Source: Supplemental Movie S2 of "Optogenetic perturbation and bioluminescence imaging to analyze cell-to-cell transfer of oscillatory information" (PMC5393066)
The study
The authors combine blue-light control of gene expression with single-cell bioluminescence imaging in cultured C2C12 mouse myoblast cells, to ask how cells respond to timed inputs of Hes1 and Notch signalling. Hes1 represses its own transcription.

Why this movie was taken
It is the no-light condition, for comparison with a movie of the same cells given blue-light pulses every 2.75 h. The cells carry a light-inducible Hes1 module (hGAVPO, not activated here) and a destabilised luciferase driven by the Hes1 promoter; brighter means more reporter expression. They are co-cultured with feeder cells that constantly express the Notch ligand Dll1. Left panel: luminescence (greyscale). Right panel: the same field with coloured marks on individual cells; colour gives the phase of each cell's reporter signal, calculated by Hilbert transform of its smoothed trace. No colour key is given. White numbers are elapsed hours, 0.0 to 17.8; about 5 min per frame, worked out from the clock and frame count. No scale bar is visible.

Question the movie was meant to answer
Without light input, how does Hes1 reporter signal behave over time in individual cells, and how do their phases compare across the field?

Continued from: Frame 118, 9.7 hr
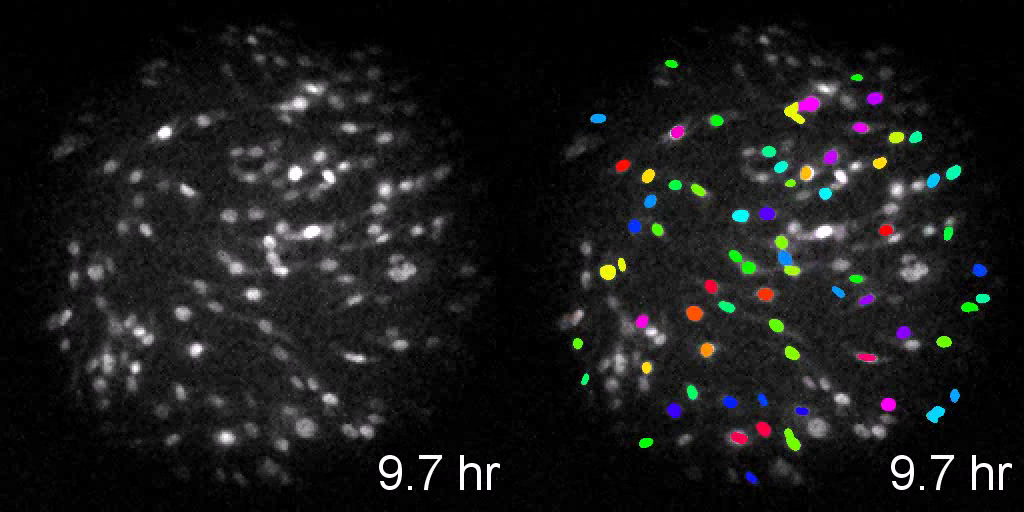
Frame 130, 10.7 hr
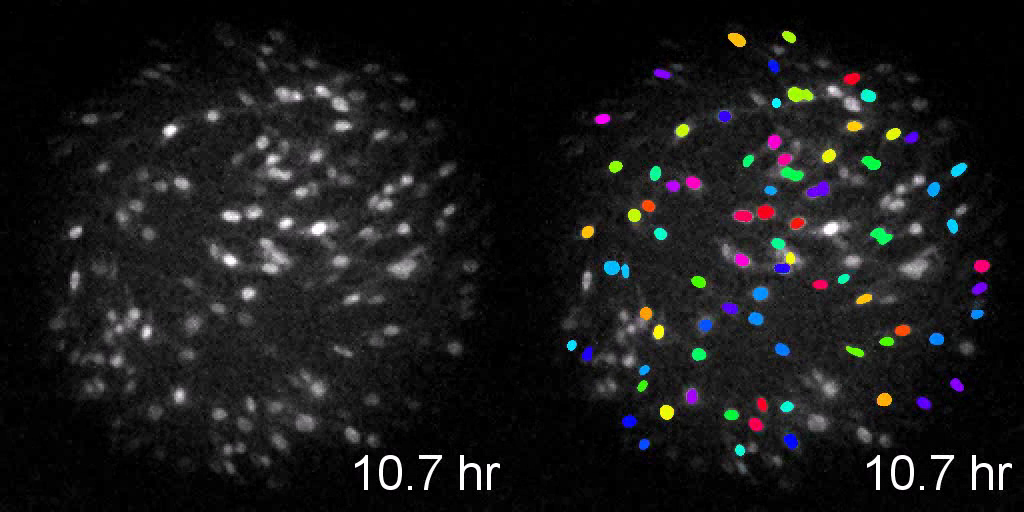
The central Hes1 wave has turned over: myoblasts that were in the dim stage now start a new pulse, while gap cells that were near peak enter repression. Two adjacent central cells brighten together over 1.0 h, and the follower nearly catches its leader as both reach the bright stage. Two neighbours below also leave the dim stage in step and brighten. Falling Hes1, letting Notch restart transcription, fits both pairs; coupling or uneven phase speed could explain the matching.

Contact alone does not align cells: in the cluster beside them, one cell runs through and past its peak phase while a touching neighbour barely leaves the dim stage. The two gap cells fade from peak, consistent with self-repression and luciferase decay, as does the previously rising cell near the top.

A bright cell just right of the gap runs through the dim stage but stays fairly bright, so its phase probably follows a shallow dip. A bright cell near the bottom edge appears to divide before fading, so its fall is partly uncertain.

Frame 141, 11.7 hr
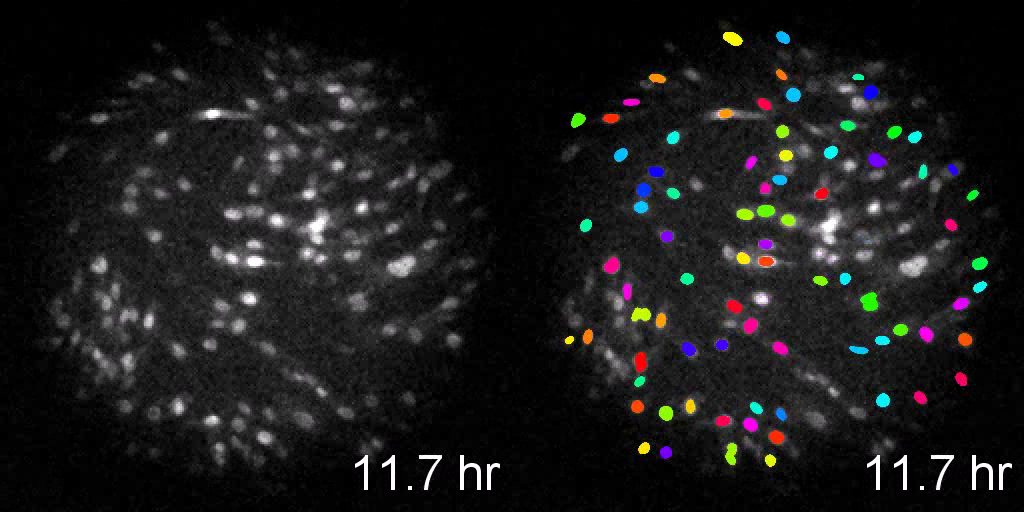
The central myoblasts hand the Hes1 pulse on again: the three in the upper row, near peak an hour ago, advance about a quarter-turn into the falling stage, and at least two fade. Self-repression plus luciferase loss fits. Just below them, one spindle cell climbs from mid-rise through its peak and becomes very bright, trailing its neighbour by about an eighth of a turn throughout, while the cell between these rows is only now leaving its trough. Contact therefore allows matching but does not impose one phase.

An upper-left spindle cell climbs to very bright, and several gap cells move from the dim stage toward peak, as expected once Hes1 decays and Notch restarts transcription. The lower gap cell followed continuously covers about a third of a turn in this hour, an ordinary Hes1 pace of about 3 h per cycle.

Right of the central rows, one cell's phase races through most of a turn as it swells, elongates and splits into two bodies, so division rather than a Hes1 pulse explains that apparent cycle. The field remains mixed.

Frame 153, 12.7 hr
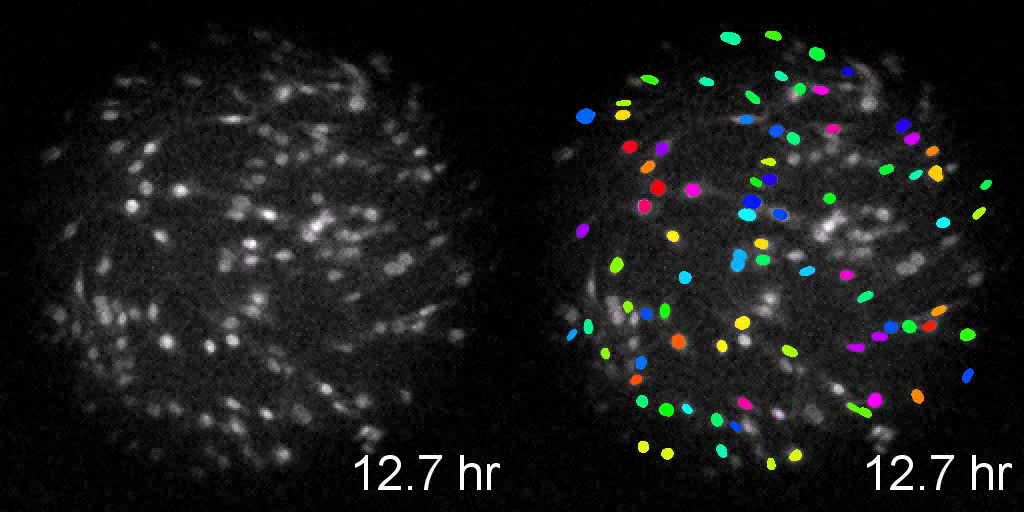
The gap myoblasts now fire a clear Hes1 pulse while the central upper row is repressed, so neighbouring groups sit in roughly opposite halves of the cycle. Two cells low in the gap brighten strongly, pass their peak phase nearly together and start to fade; several upper-left gap cells reach peak and brighten too. One low gap cell can be followed without a break from its previous peak, and the interval is about 2.7 h; an upper-left gap cell gives about 3 h. Both fit the known Hes1 range.

The upper-left spindle cell fades through half a turn, as self-repression and luciferase loss predict. The three upper-row cells enter the trough phase, though one stays fairly bright. Just below, the spindle cell fades past peak while its neighbour follows about a quarter-turn behind, a lag nearly unchanged over the hour. Contact therefore does not pull this pair together, although similar pulse speeds alone could preserve the lag.

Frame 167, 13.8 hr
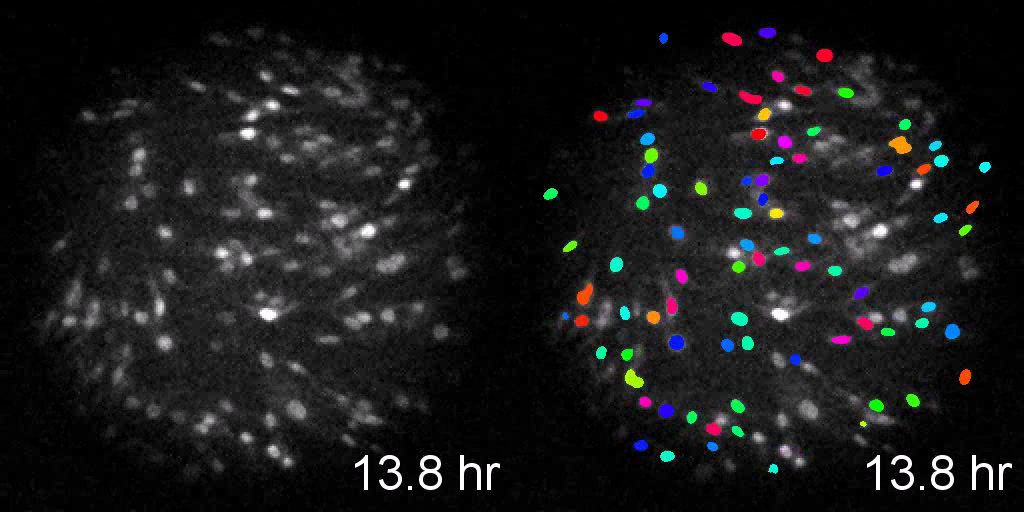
The pulse shifts into the upper central myoblasts as the gap cells enter repression. Two neighbours near the top of the central column climb together to peak phase over 1.1 h and become much brighter, the spindle-shaped one ending slightly ahead; several fainter cells along the upper edge make a similar half-turn. Decay of Hes1 in cells repressed at about the same time could let Notch restart transcription in this whole region, with or without coupling. The upper-left and low gap cells meanwhile pass into the dim stage and fade, as self-repression and luciferase loss predict.

The central upper row splits: one cell fires a clear pulse and passes its peak, while the cell beside it lingers in the trough, and a third's phase steps backward, so its estimate is doubtful. Nearby contact and ligand therefore do not set when repression lifts.

An unmarked cell right of the gap becomes the field's brightest; a pulse, rounding or overlap could explain it, and no division is visible.

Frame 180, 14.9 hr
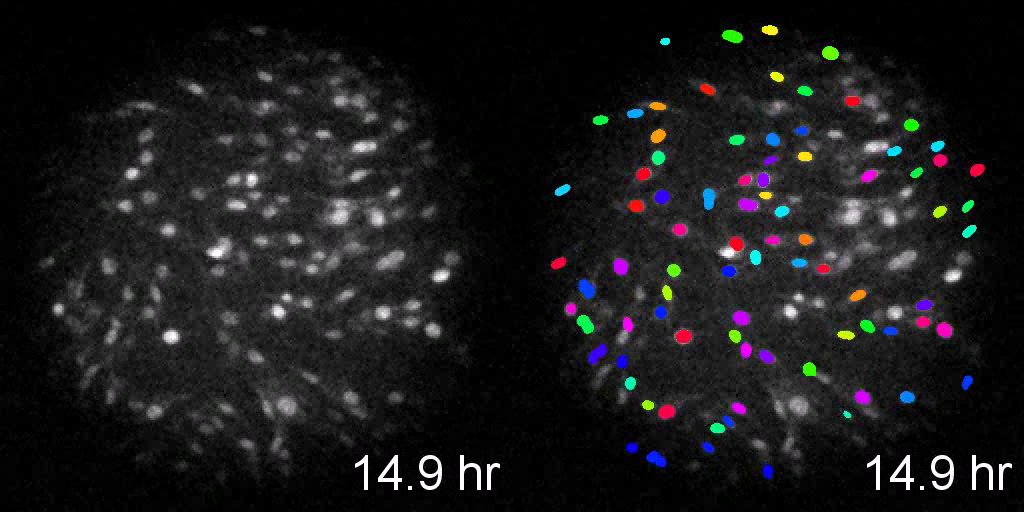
The gap myoblasts start another Hes1 pulse while those along the upper edge enter repression, so regions keep trading places rather than converging. At least three upper-left gap cells climb from dim stages to peak phase. If these are the cells that peaked near 12.7 h, about 2.2 h separates pulses, close to the earlier interval. A low gap cell also brightens strongly at its peak. Decay of Hes1, letting Notch restart transcription, fits both. The upper-edge cells make the opposite half-turn, and the bright cell at the top of the central column fades, as self-repression and luciferase loss predict.

Within the central cluster, three close neighbours occupy different stages: one rises to peak while the second falls from peak to trough and the third is just leaving the trough. All move forward, so contact and shared ligand still impose no common phase.

The very bright unmarked cell fades without visibly splitting, which favours a pulse or transient rounding over completed division.

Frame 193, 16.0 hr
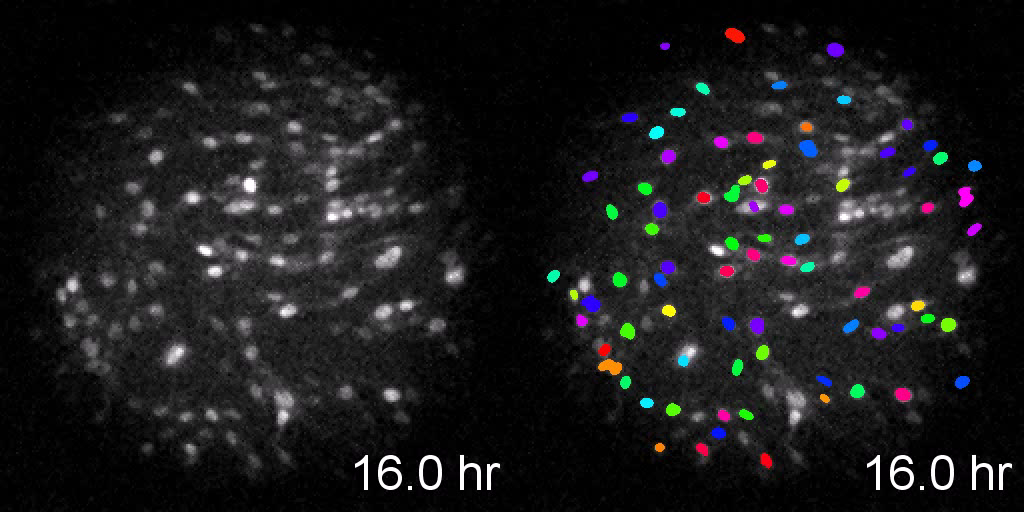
The central-row myoblasts swap roles: at least three that were at or just past their Hes1 peak advance into repression, while three interleaved with them climb from the trough to near-peak phase. One of the climbers brightens clearly, and the former peak cell beside it fades. Hes1 decay releasing Notch-driven transcription explains the rises; self-repression and luciferase loss explain the falls. Opposite phases persist within a cell or two, so contact and shared ligand still do not align them. Just above, one neighbour of a touching pair becomes the brightest cell while the other moves toward its trough.

Three upper-left gap cells leave their peak together and fade, completing the pulse I described last time; similar starting phases or coupling could keep them close.

The bright low gap cell elongates and appears to split into two touching bodies while its phase mark races through more than a full turn. I had read its brightening as a Hes1 pulse, but mitotic rounding probably contributed.

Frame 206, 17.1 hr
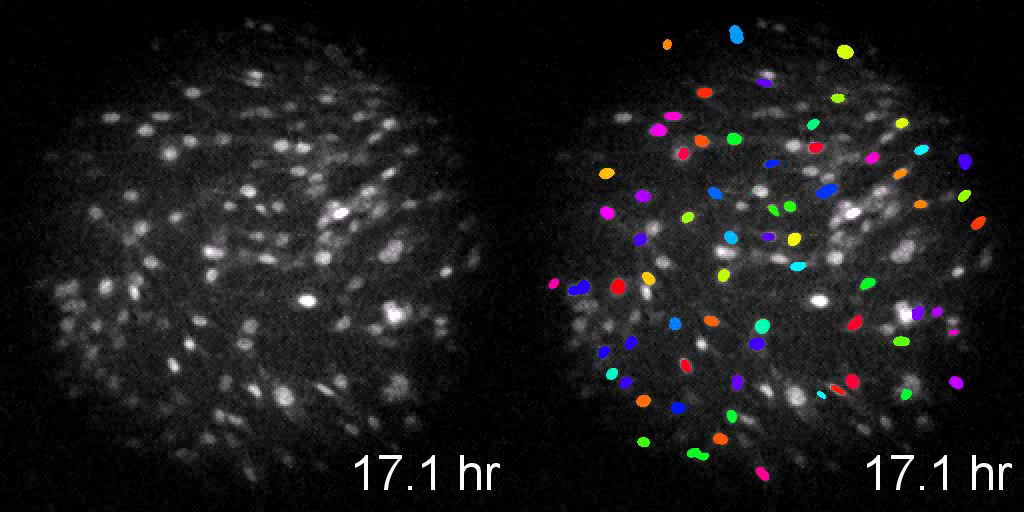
The low gap cell has finished dividing: its two touching bodies separate into dimmer daughters that move apart. The marked daughter runs through more than a full turn of phase in 1.1 h, so the estimate follows shape change and shared luciferase more than a Hes1 cycle.

Cleaner cells keep trading roles. Along the upper-left edge, three faint myoblasts climb a third to half a turn to near peak and two brighten strongly, as does one at the left of the gap, consistent with Hes1 decay releasing Notch-driven transcription. The very bright cell of the central touching pair and two former peak cells nearby fade toward the trough, as self-repression and luciferase loss predict. Neighbours that were in the trough now enter the rising stage, so opposite phases persist side by side.

The three upper-left gap cells leave the trough and climb again, but not in step: two are close to peak and the third is mid-rise. None has peaked again 2.2 h after their last shared peak, so this cycle runs a little longer than the one before. After 17 h of shared ligand, the field remains mixed.

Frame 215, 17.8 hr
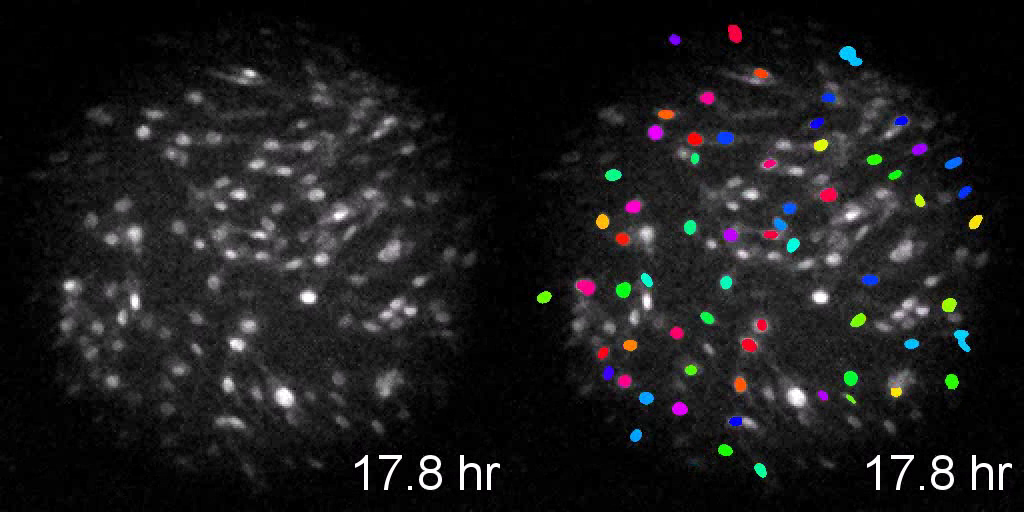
The upper-left gap myoblasts near the end of another climb, spread out rather than together: one passes its peak about 2.5 h after its last, a second is just reaching peak, and a third is still short of it after almost 3 h. Their intervals lie in or just above the known Hes1 range, although phase estimates are weakest at a trace's end. In the central cluster, two cells reach peak while close neighbours only leave the trough. Low in the gap, three cells brighten into their peaks as two to their right fall toward the trough, so Hes1 decay and self-repression still coexist side by side.

Division continues: a bright cell in the central row splits into two small bodies that part and dim, and a bright mass toward the right edge resolves into about four, probably including a division.

After 17.8 h without light, individual cells keep pulsing, and their phases are as scattered as a random set. The rhythms therefore persist under steady Dll1 without a common phase; how far they depend on Dll1 is not tested here. This is the baseline for testing whether light pulses can align them.

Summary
These C2C12 myoblasts carry a Hes1 feedback loop: Dll1 on feeder cells activates Notch, Notch switches on Hes1, and Hes1 protein represses its own promoter until it decays. The luciferase reports promoter activity with a lag. At 0.0 h the cells already differed widely in brightness and phase. Between about 1.2 and 2.2 h the population was mildly biased toward falling and trough stages, then lost that bias. By 3.3 h single cells had risen and faded in the order expected of self-repression. Pulses then continued out of step. Between 6.5 and 10.7 h central subgroups passed peaks and troughs at staggered times; by 12.7 h gap cells peaked while the central upper row was repressed, and by 13.8 h these gap cells faded as upper-edge cells rose. Two gap cells followed without a break peaked near 9.3-9.6, 12.3-12.4 and 14.9 h, 2.5-3.1 h apart. Over all long tracks a cycle took a median of about 2.4 h, within the 2-3 h reported for Hes1 in other work (PMC4197574). Cells also moved and divided throughout, with clear divisions in the intervals ending at 5.0, 8.2, 8.9, 10.7, 11.7, 17.1 and 17.8 h. The mechanism is known from other work; the movie shows only reporter output.

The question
Without light, individual myoblasts repeatedly raise and lower Hes1 reporter expression, unevenly and with variable amplitude, and the population holds no common phase. On a scale where 0 is evenly scattered and 1 is perfect alignment, the marked cells average 0.14, close to the 0.11 expected for that many random phases, and peak at 0.33 only during the early bias. In the companion movie with light every 2.75 h the same measure averages 0.51 and reaches 0.82, so light pulses do align these cells. Small neighbouring groups sometimes match, then usually separate. The single-cell answer is partial: pulses are visible (3.3-4.2, 12.7-14.9 h), but some cells are unmarked, division distorts some phases, and a Hilbert phase can turn noise into apparent cycles.

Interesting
1. Local patches, such as the gap cells at 12.7-17.8 h, pulse at similar times. Across the movie, near neighbours are only barely more alike in phase than shuffled cells, so chance explains most patches; weak coupling or shared ancestry remains possible, with low confidence. Myogenic cells can make oscillating Dll1 under Hes1 control (PMC7910593), which could couple them, but steady feeder Dll1 may swamp that signal. Repeat with myoblasts that cannot make Notch ligands.

2. Division coincides with brightening, then two dimmer daughters (5.0, 8.9, 17.1 h). I am confident about the divisions, but not about their effect on Hes1. Rounding may raise the signal, or mitosis may reset the oscillator. Add a constitutive luciferase of another colour and a cell-cycle marker, then compare sister phases.

3. Some cells linger in the trough while neighbours cycle (3.3, 6.5, 13.8 h). Slower Hes1 decay or weaker Notch input could delay the next pulse; confidence is moderate, because faint traces give poor phases. Measure trough duration alongside tagged Hes1 protein, and vary Dll1 dose or feeder contact.

